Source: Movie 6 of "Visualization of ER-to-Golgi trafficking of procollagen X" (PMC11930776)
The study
The authors tag type X procollagen, a short-chain collagen made in the endoplasmic reticulum (ER), with cysteine-free GFP in its N-telopeptide region. They use live imaging to study its transport between the ER and the Golgi, and separately test which proteins its secretion needs.

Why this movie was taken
It is one of a set pairing the tagged procollagen with different markers. HT-1080 human sarcoma cells transiently express GFP-COL10A1 (green, the procollagen) and mCherry-ERGIC53 (red, a marker of the ER-Golgi intermediate compartment, ERGIC). Ascorbic acid was added to induce procollagen export, then the Golgi region was photo-bleached before filming. Single merged confocal panel (Leica SP8, 63x oil objective, 37°C), one frame every 1.5 s, 10 frames, printed clock 0.0 to 13.5 s. Time zero is when the authors first identified the structure they followed, not the time of ascorbate addition. Scale bar 2 µm. The caption mentions arrows, but none are seen in the first and last frames.

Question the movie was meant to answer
How do GFP-COL10A1 structures behave over these seconds, and what is their relation, if any, to the mCherry-ERGIC53 signal?

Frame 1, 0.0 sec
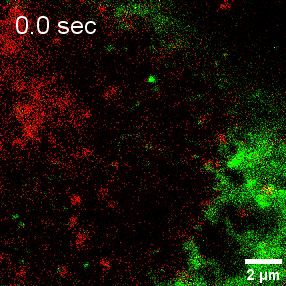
The HT-1080 cell is making type X procollagen in its ER, where chains assemble into trimers. Ascorbate supports prolyl hydroxylation, which stabilises the triple helix and lets folded procollagen leave. Export normally starts at COPII-coated ER exit sites and passes through or beside the ERGIC, where ERGIC53, a cargo lectin that cycles between ER and early Golgi, is concentrated. Even a short-chain collagen rod, roughly 150 nm long, is longer than a typical COPII vesicle is wide (60-80 nm; PMC10511052), so the form of its carrier is an open question. Bleaching the Golgi region removes resident GFP there, so procollagen moving in or nearby is easier to see. The test is whether moving procollagen carries ERGIC53 with it.

At time zero, most GFP-COL10A1 fills a mesh with dark gaps, probably the ER, with brighter patches that could be local cargo accumulations or thicker ER. ERGIC53 marks scattered puncta and a broad, GFP-poor area on the opposite side, perhaps the bleached Golgi region. The markers are largely separate, but ERGIC53 already touches the mesh: one spot abuts bright procollagen inside it, and two clusters sit on its outer margin, one of them partly overlapping dim procollagen. The ER margin therefore already has likely export sites. A compact procollagen punctum lies well away from the mesh with little ERGIC53; a single frame cannot show whether it is a carrier.

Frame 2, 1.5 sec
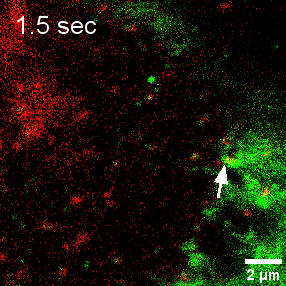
ERGIC53 now overlaps a procollagen-rich patch at the margin of the presumed ER, the site the authors mark with an arrow. At time zero this patch was bright in GFP-COL10A1 but almost free of ERGIC53, with ERGIC53 signal lying just outside it. By 1.5 s mixed signal sits at its outer end, and the procollagen reaches about 0.3 µm further outward, still continuous with the mesh. An ERGIC membrane may be meeting an ER exit site where procollagen is gathering, as ERGIC53 membranes do at procollagen VII patches in other cells (PMC4709264), or ERGIC53 may be entering a carrier that is starting to form. Chance overlap is also possible, because confocal resolution cannot separate touching membranes from a shared one, and one frame does not show release.

The marked site is not the only meeting point. A second ERGIC53 cluster lies about 1 µm along the same margin beside procollagen, and a separate punctum holding both markers, faint at time zero, is now distinct about 1.9 µm outside the marked patch. The ERGIC53 spot inside the mesh also stays beside bright procollagen. Near the isolated procollagen punctum, which has not moved and still has little ERGIC53, a small spot with both markers has appeared about 1 µm away. Procollagen thus seems to exist both with and without ERGIC53 in this one cell.

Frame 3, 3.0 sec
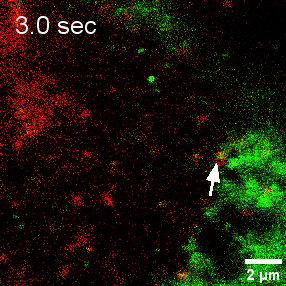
The site marked at the ER margin now looks like a small ERGIC53-bearing structure separating from the bulk of the procollagen. Mixed signal that overlapped the outer end of the bright procollagen patch at 1.5 s now sits about 0.6 µm away along and outside the margin, while the patch's edge has drawn back by about 0.3 µm and stays bright. If this is the same structure, it moved at roughly 0.4 µm/s. Its procollagen signal peaks at about half that of the patch, but dim mesh beside it adds to that value.

A carrier budding from an exit site could look like this, but so could an ERGIC membrane touching the ER and leaving. Identity across the gap is uncertain, because ERGIC53 already lay just outside the patch, and the second ERGIC53 cluster on this margin, about 0.7 µm from the new position at 1.5 s, has now faded. That cluster could have moved in instead. Procollagen still bridging toward the mesh leaves detachment unproven.

The mixed punctum further outside the margin stays in place, and ERGIC53 persists beside procollagen deeper in the mesh, though more weakly. The isolated procollagen punctum stays put and largely ERGIC53-free, and the small mixed spot near it has gone. A second ERGIC53-poor punctum appears about 1.7 µm from it, perhaps entering the focal plane.

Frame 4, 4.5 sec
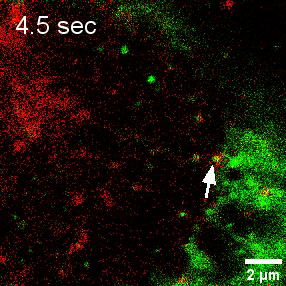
The ERGIC53-bearing structure at the ER margin now holds a compact core of GFP-COL10A1, which strengthens the case that the two markers travel together. It has shifted only about 0.2-0.3 µm further from the bright procollagen patch, slower than the previous step, and ERGIC53 signal still trails back toward the mesh. It could be a carrier still tethered to an exit site, or an ERGIC membrane receiving cargo there. The mixed signal has now lasted several frames, so a one-frame chance overlap is less likely, but detachment is still unproven.

Other procollagen puncta carry little ERGIC53. One stays put. Its neighbour is replaced by a brighter punctum about 0.9 µm away, toward the ERGIC53-rich area; if it is the same object, it moved at about 0.6 µm/s, a speed compatible with motor transport, although faint GFP already lay at that spot. Another punctum appears just outside the mesh, perhaps from another focal plane. ERGIC53 deeper in the mesh is stronger again, so its earlier dimming was probably fluctuation.

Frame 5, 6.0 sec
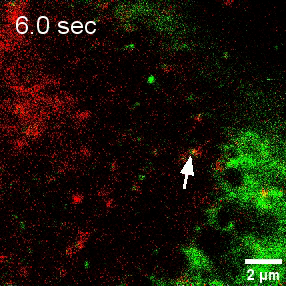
The ERGIC53-bearing structure with its procollagen core now appears to have left the ER margin. The authors' marked site lies about 1.3 µm further out, across a gap with little GFP-COL10A1, toward the ERGIC53-rich area. If it is the same object, it moved at about 0.9 µm/s after the slow previous step, which fits release followed by microtubule motor transport.

Identity is not secure, however: the mixed punctum seen outside the margin since 1.5 s lay within about 0.35 µm of the new position at 4.5 s. The marked structure is now brighter in ERGIC53 than that punctum was, and a second, fainter mixed spot has appeared about 0.6 µm beyond it. The structure may therefore have caught up with the punctum or displaced it, or the punctum barely moved and the original lost its procollagen signal. Some ERGIC53 stays at the margin with little procollagen, so perhaps only part of the ERGIC membrane departed.

ERGIC53-poor puncta behave differently. One stays put; the possible mover shifts only about 0.4 µm, mostly backward, weakening the case for directed transport. The punctum just outside the mesh is gone, and another ERGIC53-poor punctum appears about 2.9 µm away on the side facing the ERGIC53-rich area. It could be the same carrier in a fast run of about 2 µm/s, or two objects crossing the focal plane. Deep in the mesh, ERGIC53 remains beside procollagen.

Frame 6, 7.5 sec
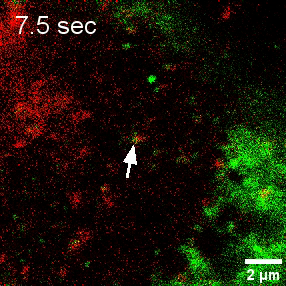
The structure with both ERGIC53 and procollagen now seems to be in fast transport toward the ERGIC53-rich area, probably the Golgi region. The authors' marked site has jumped about 3.2 µm, so if this is one object it averaged about 2.1 µm/s, more than twice the previous step. That is faster than the 1.2 µm/s mean of single dynein-dynactin runs in human cells (PMC13016606), but inside the 0.2-3.1 µm/s range of ER-to-Golgi carriers in another study (PMC4021352). It is too far in 1.5 s for likely free diffusion of a membrane carrier, so motor transport along a microtubule is the best guess.

Identity is inferred but has support: the peak procollagen signal is unchanged from the previous site and ERGIC53 is only slightly lower, so the two markers appear to have moved together. A faint mixed remnant stays near the previous site, where a second spot already lay, so the mover probably left that spot behind. Other sources are possible. Dim procollagen lay closer to the new position, and the ERGIC53-poor punctum that appeared at 6.0 s, about 2.1 µm away, has vanished; it would have had to gain ERGIC53 to be this object.

ERGIC53 persists at the ER margin and deep in the mesh, as expected of lasting exit-site-associated membranes, while the bright ERGIC53-poor punctum remains still.

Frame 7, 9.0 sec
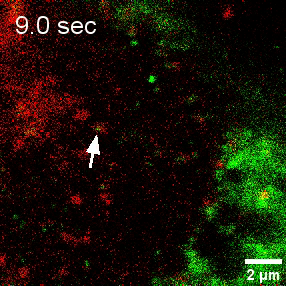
The structure carrying procollagen and ERGIC53 continues its run toward the ERGIC53-rich area, probably the Golgi region, covering about 2.1 µm at an average of 1.4 µm/s. That is slower than the last step, but in much the same direction, as expected of a carrier kept on a microtubule track by a motor, probably dynein. Identity is better supported here: the mixed signal has largely gone from the previous site and appears where there was almost none, now about 1 µm from an ERGIC53 punctum bordering the rich area. No fusion or delivery is visible.

A small procollagen core still has ERGIC53 around it, so the markers still travel together. The core looks dimmer, which could be focus drift, bleaching or noise rather than cargo loss.

The mixed spot on the route behind it also persists, so it may be a separate, slower ERGIC element. ERGIC53 at the ER margin and deep in the mesh stays in place, as does the bright ERGIC53-poor punctum, which argues against whole-cell drift.

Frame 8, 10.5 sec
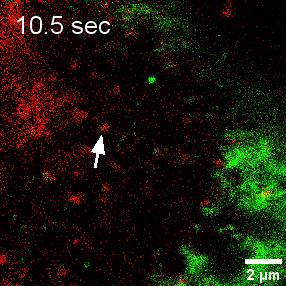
The carrier has stopped its run: the structure holding procollagen and ERGIC53 shifts only about 0.2-0.3 µm, slightly back from the ERGIC53-rich area, after covering about 2.1 µm in the previous interval. Such a small step is close to its own size, so it reads as a pause rather than a true reversal, although a short back-and-forth between frames would be missed. Dynein may have let go or stalled, opposing kinesin may be pulling, or the carrier may be tethered near the presumed Golgi region. It still lies more than 1 µm from the nearest distinct ERGIC53 punctum, so docking or fusion is not seen.

The two markers stay together through the stop, which supports one shared carrier. Its procollagen signal has fallen again, to less than half of that at 7.5 s, while ERGIC53 has not fallen over the same time. The bright ERGIC53-poor punctum lost only about a tenth of its peak, so bleaching alone is an unlikely cause; the carrier's procollagen core may be leaving focus or turning, and real cargo loss is not shown. GFP-COL10A1 peaks about 0.15 µm closer to the rich area than ERGIC53, perhaps in a distinct domain, but this is below the resolution of the microscope and other mixed spots show shifts of comparable size.

A separate mixed spot appears elsewhere, perhaps from another focal plane. ERGIC53 at the ER margin and the bright ERGIC53-poor punctum stay put.

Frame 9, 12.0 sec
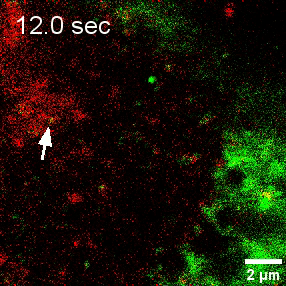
The carrier seems to have resumed its run and reached the edge of the ERGIC53-rich area, probably the Golgi region. The mixed spot has vanished from its pause site, and the authors' marked site lies about 2.8-2.9 µm further along in nearly the same direction, an average of 1.9 µm/s. This fits a motor, probably dynein, re-engaging after a pause. An ERGIC53 punctum near the route remains in place, with no sign of fusion there.

The procollagen core is small, but it appears where no such spot stood before, and it is about as bright as the carrier was at 9.0 s and brighter than the two faint spots that linger within the rich area. That supports arrival of something carrying procollagen. Identity is still weaker at this step, because dense ERGIC53 there means overlap no longer shows that the carrier itself bears the marker. Delivery into Golgi membrane is not shown.

Outside the ER margin, two sites that have held weaker mixed signal on and off since the start brighten into elongated structures with both markers. One is close to where the carrier lay at 6.0 s. Lasting ERGIC elements that gather cargo repeatedly would look like this, as would membranes drifting back into focus. The isolated ERGIC53-poor punctum still has not moved.

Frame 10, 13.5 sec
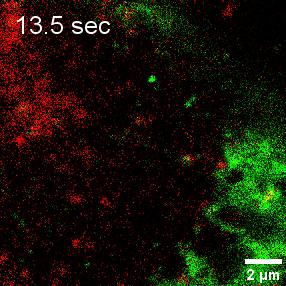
The carrier's run seems to have ended at the ERGIC53-rich area, probably the Golgi region. Where the authors marked it at 12.0 s, only a weak mixed signal remains, displaced about 0.25 µm and with about half the procollagen peak. The carrier may be tethered or fusing, which would spread its cargo into a larger membrane, but focus drift, bleaching or noise would also blur so dim a spot. Two similar faint spots persist nearby, so delivery is not shown.

Near the ER, one of the two recurring mixed sites has brightened further, until its procollagen and ERGIC53 peaks nearly match those of the carrier at 7.5 s. Another carrier may be forming or arriving there, though no movement is seen. The other site has lost its mixed signal, and a bright, elongated procollagen punctum with little ERGIC53 now lies about 1.3 µm away; it may be new in focus, since faint GFP was already there. The isolated ERGIC53-poor punctum has not moved by more than about 0.05 µm throughout.

Overall, the movie supports an ERGIC53-associated procollagen carrier moving from the ER margin toward the presumed Golgi in fast runs with a pause, alongside procollagen puncta with little ERGIC53. Its identity across the long jumps remains inferred.

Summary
HT-1080 cells fold type X procollagen in the ER, and ascorbate promotes its export. GFP-COL10A1 stayed mostly in a mesh that is probably ER, while ERGIC53 marked puncta and a broad region, probably the bleached Golgi area. From 1.5 to 3.0 s, mixed signal at the ER margin appeared to separate from a procollagen-rich patch. It held a compact procollagen core at 4.5 s and lay across a gap by 6.0 s. If it is one object, it then ran toward the ERGIC53-rich region at about 2.1 µm/s (7.5 s) and 1.4 µm/s (9.0 s), paused at 10.5 s, and moved about 2.8-2.9 µm more by 12.0 s. From 1.5 to 12.0 s its net displacement was nearly 10 µm. Fast, nearly straight runs with a pause fit microtubule motor transport, probably by dynein, though neither was labelled. The speeds lie within the 0.2-3.1 µm/s reported for ER-to-Golgi carriers (PMC4021352). At 13.5 s only weak signal remained at its endpoint, so arrival is plausible but fusion was not seen. The ER mesh kept its layout, with small tubule rearrangements.

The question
Partly answered. A small GFP-COL10A1 structure seems to leave the ER margin with ERGIC53 and travel with it toward the presumed Golgi. The best evidence is 4.5 to 10.5 s, especially 6.0 to 10.5 s: both signals keep similar peaks across the longest jump (6.0 to 7.5 s), then stay together through the pause in a sparsely labelled area. Budding (1.5 to 6.0 s) is less certain, because a second ERGIC53 cluster and a separate mixed punctum lay close to the path. Arrival (12.0 to 13.5 s) is supported by a procollagen spot where none stood before, but the destination is too rich in ERGIC53 to show that the spot itself carries it. In a companion movie with a Golgi marker, a procollagen carrier likewise runs to the Golgi edge, halts there and fades. Procollagen IV behaves differently in these cells: only 6.3% of its vesicles carried ERGIC53 (PMC10511052). Several procollagen X puncta here also lack clear ERGIC53, so one tracked structure cannot show how common this route is. Long jumps between frames leave identity inferred.

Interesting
1. ERGIC53 remains, or reappears, at the ER margin after the structure leaves (6.0 to 13.5 s), and a mixed site about 2 µm outside it brightens again at 12.0 to 13.5 s, until its procollagen peak matches that of the carrier at 7.5 s. A lasting ERGIC site may release carriers repeatedly. Confidence is moderate for persistence, low for repeated release, which was not seen. Test with faster volumetric imaging plus a SEC31 or TANGO1 marker.

2. Within the moving structure, procollagen peaks up to about 0.15 µm nearer the destination than ERGIC53, even while paused at 10.5 s. In other carriers, cargo occupies the Golgi-facing domain and COPI the opposite one (PMC4021352), so ERGIC53 might be sorted for return to the ER. Confidence is very low: the offset is below resolution, and unrelated mixed spots show shifts of comparable size. Test with simultaneous two-channel super-resolution imaging and COPI labelling.

3. A bright, ERGIC53-poor procollagen punctum stays still for all 13.5 s while the other structure travels. It could be a stalled carrier, an exit site with little ERGIC53, or procollagen held for degradation. Confidence is high that it is immobile over this time, low about its identity. Test with SEC31, LC3 and LAMP1 markers, longer tracking and local photobleaching.

